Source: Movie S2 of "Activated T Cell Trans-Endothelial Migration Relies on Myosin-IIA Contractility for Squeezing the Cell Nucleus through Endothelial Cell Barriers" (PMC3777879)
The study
The authors delete the motor protein myosin-IIA in activated mouse T cells, by retroviral Cre-GFP in cells with floxed alleles, and test what it does when T cells cross endothelial barriers, in culture and in mice.

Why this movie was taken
It is the control example for the flow-chamber assay. An activated control T cell (normally floxed cells given a GFP-only virus, so myosin-IIA is kept) is on a monolayer of bEnd.3 mouse brain endothelial cells under physiological shear flow (2 dyne/cm2). Left: phase contrast. Right: the same field with T cell fluorescence (green) overlaid; the green marks the whole T cell, not myosin. In phase contrast, the authors use the presence or absence of a white ring, and how dark the cell is, to judge its position relative to the monolayer. An arrow marks the T cell of interest; other bright cells are not identified. Images every 15 s; printed clock (min:sec) runs 00:00 to 08:45. Scale and flow direction not stated.

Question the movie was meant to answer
How do the position, shape and phase-contrast appearance of a control T cell on the endothelium change over time under flow?

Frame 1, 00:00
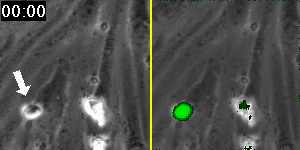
An activated T cell is sitting on the luminal face of a brain endothelial monolayer, held against flow and not yet under the barrier. A complete white ring surrounds its compact, slightly oval body, the phase-contrast sign of a thick cell standing above the endothelium, and the whole-cell marker fills a smooth outline with no obvious protrusion. The bEnd.3 cells beneath are long, thin and closely apposed. A bright line that may be a cell border runs up to the T cell, so it could already be near a junction, though one frame cannot settle that.

In other work, T cells resist shear by binding endothelial ICAM-1 and VCAM-1 through the integrins LFA-1 and VLA-4. They then flatten, polarise and crawl, with actin polymerisation pushing the front while myosin-IIA contracts the cell body and helps release the rear. Crossing also means forcing the stiff nucleus through a narrow gap, where myosin-IIA contraction could matter most. This control cell keeps myosin-IIA, so it sets the normal sequence against which deleted cells can be judged: whether it spreads, migrates, and loses its ring as it passes beneath the endothelium. The very bright neighbours carry little marker signal, and their identity is unknown.

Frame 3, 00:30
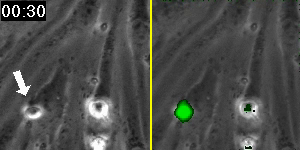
The T cell has polarised, pushing a protrusion from one side of its body toward the bright line that may be an endothelial border. The whole-cell marker shows a small point there by 00:15 and a broader, blunt lobe by 00:30, while the body hardly moves. Growth at this speed is probably driven by actin polymerisation, with integrin adhesions holding the cell against flow.

In phase contrast, the ground beside that edge has darkened where the lobe lies, and no white ring encloses the lobe. The ring still surrounds the body, though it is thinner on the protruding side. The lobe is therefore thin and closely apposed to the endothelium: either a flat leading edge on top or a first probe beneath it. Its position at the possible junction fits probing for an entry point, but does not prove entry. The thick body, presumably including the nucleus, is still above the monolayer.

The bright, weakly marked neighbour has rounded up from an elongated shape.

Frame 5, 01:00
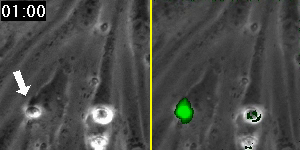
The T cell pushes its thin lobe a little further along the possible endothelial border and then holds it there, while its body stays anchored. The whole-cell marker shows the lobe lengthening and filling between 00:30 and 00:45, becoming a tapered point, with almost no further gain by 01:00. The dark, ringless ground beneath it follows the same course, deepening by 00:45 and then steady, so this looks like a short burst of protrusion followed by a pause.

The ring around the body has become smaller and rounder and is brightest on the side away from the lobe, so less of the cell now stands tall above the endothelium. Probably some cytoplasm has moved into the lobe, with actin polymerisation driving the tip and perhaps myosin-IIA contraction squeezing the body, though neither is imaged. A dark lobe with a shrinking ring fits a probe reaching beneath the monolayer, but a flat leading edge on top remains possible. Most of the cell has not crossed.

The bright, weakly marked neighbour has shifted position while staying fully ringed, so it remains above the monolayer.

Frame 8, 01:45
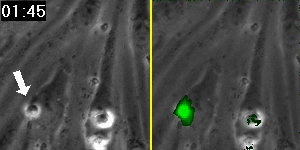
The T cell is now spreading in more than one direction while its body stays almost in place, and its outline grows by about an eighth. The first lobe advances only slightly along the possible endothelial border, and the dark ground beneath it begins to lighten. From 01:30, and more clearly by 01:45, the whole-cell marker also shows a small point on the flank facing the next bright line and a longer extension at the end opposite the lobe, turning the teardrop outline angular. In phase contrast, the dark centre of the body enlarges and the remaining ring becomes more even around the flanks and rear, opening toward the first lobe. The marker reaches past the ring at both ends, so thin cytoplasm extends outside the raised body.

Probably actin-driven protrusions are widening integrin-supported contact as the body flattens. Spreading on several sides, with the first dark lobe losing contrast, fits exploration at least as well as committed entry: in other work on brain endothelium, T cells push many protrusions into and across the monolayer before one site admits the nucleus (PMC8121105). The ring shows that a thick part of the cell is still above the monolayer.

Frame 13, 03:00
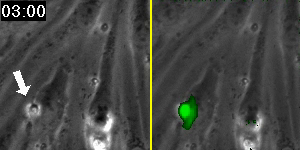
The T cell abandons its first probe and commits to one flank, while its thick body stays anchored. The dark ground under the first lobe keeps fading and is gone by 02:15 to 02:30; the marker keeps a thin spike there until 02:30 and loses it by 02:45, and the bright border line can again be followed to the ring by 03:00. A corner on the flank away from the next bright line draws in over the same minutes. The whole-cell marker instead widens into a broad, dimmer sheet on the other flank, tapering at both ends by 03:00 with a new tip beside the withdrawn one, and leaves the bright, thick core off-centre.

The white ring still encloses that core but becomes weaker and uneven, while the sheet outside it has none. Cytoplasm is probably moving from the raised body into the sheet, through actin-driven protrusion and perhaps myosin-IIA contraction. Dropping one probe and filling another fits a search for a permissive site, and the one-sided transfer favours early entry beneath the endothelium, although the sheet is not strikingly dark and could still be on top.

The weakly marked neighbour changes more sharply: from 02:00 its ring opens on one side and a dark, ringless lobe grows there. By the authors' criterion this suggests passage beneath the monolayer, but an unidentified cell flattening on top is possible.

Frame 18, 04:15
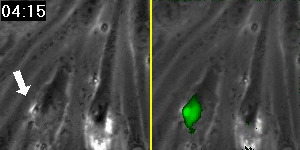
The T cell is moving its thick body through the endothelium, and most of the cell now appears to lie beneath it. The ring is still complete at 03:15, narrows by 03:30, breaks up by 03:45 and is only a small bright fragment on one flank from 04:00. Meanwhile the marker's bright core shrinks and the dim sheet beside it brightens, so cell contents are transferring sideways while the overall outline moves little. From 03:45 a faint notch separates the remaining core from the filling sheet, as expected if the cell is squeezed through a narrow opening.

Flattening on top could also remove the ring, but a raised remnant at one edge beside a filling, ringless sheet fits passage through a local gap better. Myosin-IIA contraction is probably helping push the body and nucleus through, though neither is imaged. A thin, ragged extension also grows at one end by 04:15.

The weakly marked neighbour enlarges its dark lobe but keeps a bright raised part.

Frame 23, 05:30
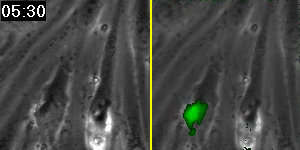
The T cell appears to be finishing its passage: its last raised part sinks, and nearly all of it now seems to lie beneath the endothelium. The compact bright remnant on one flank persists to about 04:45, becomes a curved strip by 05:00, drops in brightness at 05:15 and is a ragged edge by 05:30. The marker's core and sheet stay distinct to 05:00 and merge into one body at 05:15, as expected if the contents have cleared a narrow opening. The authors' arrow turns dark at that same frame and is then removed, possibly marking completion.

The cell also repolarises. Its earlier pointed end is absorbed by 04:45, and from 05:00 a broad, irregular front advances away from the remnant, probably by actin-driven crawling below the monolayer. The ragged extension at the other end becomes a knob on a thin neck from 04:30 and is still held out at 05:30. It lies about one starting cell width from the last raised part, so it is probably a side protrusion or adherent tail rather than cytoplasm caught in the entry gap.

The dark patch ahead extends beyond the marker, so darkness there is not all T cell. The weakly marked neighbour remains partly raised.

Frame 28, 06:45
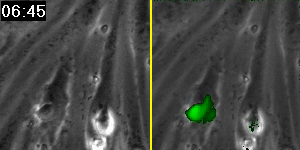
The T cell pulls in its outlying knob and spreads sideways, apparently beneath the endothelium. The knob and its thin neck persist at 05:45; by 06:00 the knob is gone and only a short point remains, and that has gone by 06:15. So quick a withdrawal fits sudden release of an adherent tail, a step where myosin-IIA contraction is known to help. A separate short spur, nearer the advancing side, is present through 06:30 and has nearly gone by 06:45. From 06:00 the whole-cell marker extends away from the old remnant, and by 06:45 a dim, ringless sheet with a pointed tip nears the next bright line, probably driven by actin.

The thick core stays near the presumed entry site. From 06:15 a dark oval gains a curved bright rim, which brightens on that flank but covers only about half of the outline. It may be the body or nucleus rounding up under the monolayer, or an endothelial edge lifted by it; a small part of the cell still raised is not excluded.

The weakly marked neighbour reverses: from 05:45 a thick ring re-forms and is nearly closed by 06:45, while its dark lobe shrinks. Its earlier flattening was probably an abandoned probe or reversible spreading, not completed crossing.

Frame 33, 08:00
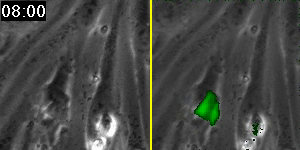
The T cell is pulling its thick body away from the presumed entry site and into the sheet it spread earlier, and it presses on the next endothelial border as it does so. The marker's bright core is compact on the entry flank until about 07:00. It then extends into the sheet, which brightens as the rear edge draws in more than twice as far as the front advances. Actin-driven spreading with myosin-IIA-assisted rear retraction probably drives this transfer, though neither is imaged.

The front does not pass the next bright line. The line itself bows outward from 07:15 along the stretch the cell touches, by up to about a fifth of the cell's starting width, and is interrupted at the cell's lower tip, while the stretches beyond the cell stay put. The cell's long axis swings round to lie along this border, giving a kite shape by 08:00. The border is therefore probably both a limit to advance and something the cell displaces, which fits a cell wedged at or under endothelial edges. From about 07:00 a second brighter part fills beside the border, separated from the core by a dim seam whose cause is unclear.

The curved rim around the dark oval breaks up from 07:30, leaving irregular bright fragments at the old site by 08:00. Some lie outside the marker, so they may be disturbed endothelium rather than raised T cell. This strengthens the case for nearly complete passage, though flattening on top is not strictly excluded.

The weakly marked neighbour keeps its thick ring and remains raised.

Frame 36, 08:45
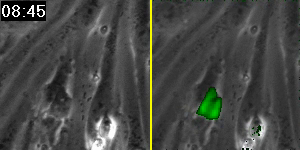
The T cell keeps its flattened state, without a ring of its own, and creeps slowly away from the presumed entry site, apparently beneath the endothelium. Its trailing tip shortens by 08:15 and is absorbed into a blunt rear edge by 08:30, while the opposite tip gains a little ground and the old-site corner draws in slightly by 08:45. Rear retraction, probably helped by myosin-IIA, therefore still outpaces actin-driven advance.

The neighbouring border responds to this shift. It bows out further beside the lobe that presses on it, while at the spot the trailing tip has left, the interrupted bright line reaches back to the cell's rear edge by 08:30. That fits an endothelial edge displaced by the T cell and recovering as it leaves. From 08:15 a notch opens in the flank and deepens where the dim seam meets the edge, just where the straight, thick part of the border gives way to the bowed part. The seam now looks more like a furrow between two lobes, perhaps competing protrusions or a cell pressed around an endothelial edge.

The bright fragments at the old site fade further, and no ring returns during these last frames. This control cell thus lost its ring progressively, mostly between 03:15 and 04:00, with a remnant lasting to about 05:15, and moved its contents sideways, best explained by completed transmigration. The weakly marked neighbour remains ringed and raised.

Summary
An activated T cell leaves the bloodstream side of an endothelium by anchoring against flow, probing with thin protrusions, then moving its thick body through a narrow gap. In other work, integrins provide the anchorage, actin drives the protrusions, and myosin-IIA contracts the body and helps free the rear; none of these is imaged here.

At 00:00 this control cell was compact and fully ringed, above the monolayer. By 00:45 it had extended a dark, ringless lobe along a possible endothelial border. This first probe faded from about 01:30 and was withdrawn by 02:45, while the cell spread on several sides and then filled a broad sheet on one flank. Between 03:15 and 04:00 most of the ring broke up as the marker shifted from the raised core into the sheet, apparently as the body passed through; the last remnant dimmed and the two parts merged at 05:15. The cell drew in an outlying knob by 06:00 and spread sideways to the next border, which bowed outward from 07:15. A partial rim near the old site, from 06:15, broke up from 07:30, and by 08:45 the cell had moved slowly away, flat and ringless.

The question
The control T cell changes from round, ringed and above the monolayer (00:00) to flattened, irregular and ringless, apparently beneath it (08:45). Its outline spreads to about 1.7 times its starting area and its centre shifts about 1.4 starting widths, with little crawling before the ring is lost. The movie answers clearly for shape and ring: frames 00:00, 00:45, 03:00, 04:00 and 05:15 show the progression. It answers only partly for position, because depth is inferred, flattening on top could also remove a ring, and a partial rim brightens again from 06:15. The later outward bowing of an endothelial border supports a cell wedged at or under endothelial edges but does not prove it. Darkness is a weak guide here: dark ground extends beyond the marker, and the crossed cell is on average no darker than the monolayer. One control cell cannot show what myosin-IIA contributes.

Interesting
1. The T cell withdraws its first dark lobe by 02:45 and moves its body toward the sheet on a different flank. In other work on brain endothelium, T cells send many protrusions into the monolayer before the nucleus enters at one site (PMC8121105). The withdrawal is clear; whether the lobe had gone beneath the endothelium is not. The dark wedge on the chosen side, present at 00:00 and deepening later, may be a thin or loosened endothelial region that favours entry. Confocal imaging of labelled endothelial membrane and VE-cadherin, begun before T cell arrival, would test both.

2. The weakly marked neighbour extends a dark, ringless lobe from 02:00, prominent at 04:15, then loses much of it as its ring thickens by 06:45. This could be an abandoned crossing attempt or reversible spreading on top. The reversal is clear; cell identity and depth are not. The authors' mixed-cell movies contain knockout T cells in another dye, so it could be one whose channel is not shown, though that is a guess. Showing that channel and imaging in three dimensions would help, as would counting reversals with and without myosin-IIA.

3. The crossed cell develops a seam from about 07:00 and a flank notch by 08:45, beside a border that bows out where the cell presses and is restored where its trailing tip leaves. Competing protrusions, a lobed nucleus or pressure around an endothelial edge could cause the seam. The border movement is clear, confidence in the cause is low; live nuclear, F-actin and endothelial membrane labels would separate these.

